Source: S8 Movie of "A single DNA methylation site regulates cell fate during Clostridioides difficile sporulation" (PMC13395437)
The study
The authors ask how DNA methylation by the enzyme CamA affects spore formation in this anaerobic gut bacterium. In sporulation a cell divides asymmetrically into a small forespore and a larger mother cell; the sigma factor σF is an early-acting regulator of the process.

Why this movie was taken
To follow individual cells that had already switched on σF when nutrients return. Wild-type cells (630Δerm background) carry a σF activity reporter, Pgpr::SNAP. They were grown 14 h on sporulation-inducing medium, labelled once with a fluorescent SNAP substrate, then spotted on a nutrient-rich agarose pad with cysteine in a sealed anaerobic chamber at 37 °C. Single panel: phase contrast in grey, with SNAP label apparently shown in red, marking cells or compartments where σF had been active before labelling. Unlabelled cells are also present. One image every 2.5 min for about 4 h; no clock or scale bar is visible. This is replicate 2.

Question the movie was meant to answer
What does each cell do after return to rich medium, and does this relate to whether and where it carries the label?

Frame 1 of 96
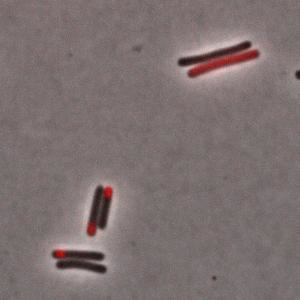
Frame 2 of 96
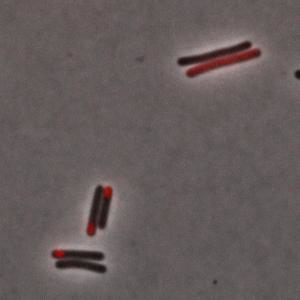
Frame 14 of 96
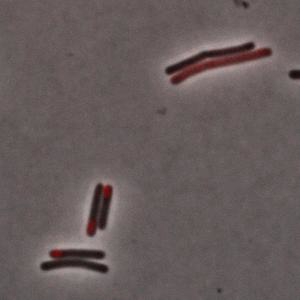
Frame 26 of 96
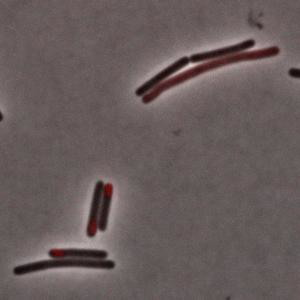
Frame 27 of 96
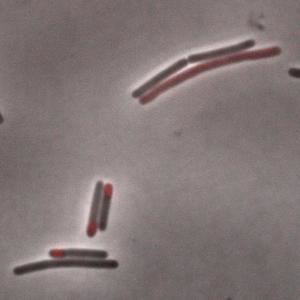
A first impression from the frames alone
Developmental stage at nutrient return may decide between finishing and stalling. Seen: the only forespore that becomes refractile is the one whose label already appeared set back from the pole at the start. The two with label reaching the pole swell but stay without bright cores for about 4 h. None divides. Inference: there may be two thresholds, one around septation or σF confinement that blocks return to division, and a later one, perhaps engulfment, that allows completion in rich medium. Cells caught between could be trapped with neither outcome. Only three cells support this, and channel offset makes the early staging uncertain.

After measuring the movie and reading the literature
Two of three committed cells stall, spores unfinished
When food returns, three bacteria already building a spore all stay non-dividing, but over four hours only one of the three makes a bright spore while the other two swell at the spore end; why they differ, including whether their stage at the start mattered, is untested in this movie.

The deciding test cannot be run here: this movie has no membrane dye or later sigma-factor reporter, and no matching cells were followed on sporulation medium. Cause and mechanism are therefore untested.

What is seen: of three rods with σF label at one end, 0 of 3 divide on rich medium, 1 of 3 (C, horizontal) makes a bright spore, and 2 of 3 (A and B, vertical) are unfinished at 4 h. The two failures differ. A starts to clear at frame 37, about when C does (frame 40), then stays grey with only a slight rise; B stays dark. Both forespores bulge, B modestly. Their mother cells pale to 0.68 and 0.58 of background against 0.39 for C, though crowding was not controlled with growing cells, and mother-cell width did not shrink.

The first reader's claim that C was ahead at the start fails. Its label centroid lay 8.0 px from the pole, A's 7.8 and B's 5.4, while uniformly labelled rods show apparent setbacks of 0.5-4.25 px.

The membrane movies S1 and S2 give a partial test, read by eye in nine cells. Curved septum at transfer: 2 of 2 finish engulfment in rich medium and start clearing. Already enclosed: 4 of 5 clear, the fifth still dark when last followed. Flat or near-flat septum: 0 of 2 advance. This goes against a need for completed engulfment at transfer, but it favours some dependence on stage, and so counts partly against my own reading. Nine cells, with two uncertain flat ones, cannot settle it. S7's one forespore-labelled cell finishes. In the sigE mutant movies no bright spores were noticed, but cells were not counted.

The source paper reports that such cells do not regrow and describes them as committed to completing sporulation. Fig 6a ends at 135 minutes, before this split is clear, and S12 Fig scores growth only, without separating finishers from stalled cells. Both figures that show nutrient return were viewed. The nearest other work opened describes mutants arrested around engulfment or with collapsing forespores. What remains new is small: 2 of 3 wild-type cells here neither grew nor finished in 4 h.

My best explanation (0.45) is that inability to grow and ability to finish are separable, with cell-specific failures at more than one step. A threshold at the start of engulfment (0.3) is the strongest rival, then slow maturation (0.13). Whether nutrients play any part is unknown.

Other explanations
1. Threshold between flat septum and the start of engulfment (0.3). For: 0 of 2 flat or near-flat cells advance, against 2 of 2 curved and 4 of 5 enclosed. Against: A in S8 clears partly and then stops; S8 stages unreadable; only two flat cells, one (S1 isolated) with a thick, possibly slightly curved septum and one (S2) with an odd ringed pole, so staging is uncertain.

2. First reader's threshold at completed engulfment (0.07). Against: 2 of 2 curved-septum cells completed engulfment on rich medium and began to clear; setback within registration error. Not excluded: neither was fully bright at the end.

3. Slow maturation cut off at 4 h (0.13). For: S1 and S2 curved cells pass through a swollen dark phase; A rises slightly late. Against: A near-flat for about 100 min and paling mother cells in A and B.

4. Light, label or handling damage (0.05). Against: neighbours grow and C, equally labelled, finishes. Ordinary failure unrelated to nutrients cannot be separated at all, since there is no sporulation-medium control; it is compatible with the best explanation.

5. Focus or tilt artefact for the missing bright cores: negligible; persists over the frames while C beside them is sharp. For the mother-cell paling, crowding halo remains a possible contributor because no growing-cell control was measured.

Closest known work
Nearest opened: PMC13395437 (source; passages and two figures). Same cells and non-resumption of growth. Left as new: within this same movie, 1 of 3 forespore-labelled cells finishes and 2 of 3 do not by 4 h, which the paper does not score.

PMC6221140 (opened at passages): C. difficile spoIID/spoIIP mutants arrest with flat or curved septa. Same: arrest at early to intermediate engulfment. Differs: mutants, no nutrient return.

PMC4605598 (opened at passages): spoIIQ/spoIIIA/spoIIIAH mutants, engulfment defects, forespore collapse in 13-27%, σG activity not dependent on these components. Differs: mutants; the failing forespores invaginate, whereas A and B bulge.

Seen only as search openings, not opened: PMC4982068 (SpoIIQ-SpoIIIAH, anomalous engulfment), PMC3213189 (B. subtilis reversible steps to commitment), PMC5104909 (B. subtilis aborted endospore formation), PMC11695771 (forespore dependence on the mother cell). The B. subtilis commitment work cited as refs 22 and 43 was not opened, so priority there is not checked.

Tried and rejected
- Staging from label position in S8: rejected; C-A difference lies within channel-to-phase error.
- S7 label position: rejected; contaminated by a bright neighbouring rod (cell D).
- Numeric phase-core tracking in S1/S2: rejected; tracks slipped onto gaps and halos. All S1/S2 outcomes are by eye.
- First width script: merged the two touching rods.
- Forespore FWHM in a check: misreads hollow cores (A, C) and jumps at frame 1; bulging of A rests on a check and images.
- Mother-cell narrowing: not found; width flat (A 6.8 to 7.7, B 6.8 to 7.2 px). Only paling is kept, without a growing-cell control.
- My first draft called the whole interpretation unsupported. The S1/S2 tally by stage goes partly its way, so this is now "partly supported".
- Not run: membrane or σ-factor staging in S8, longer imaging, sporulation-medium control (no such data); S3 and S4; a count of sigE- cells; crowding control for paling.

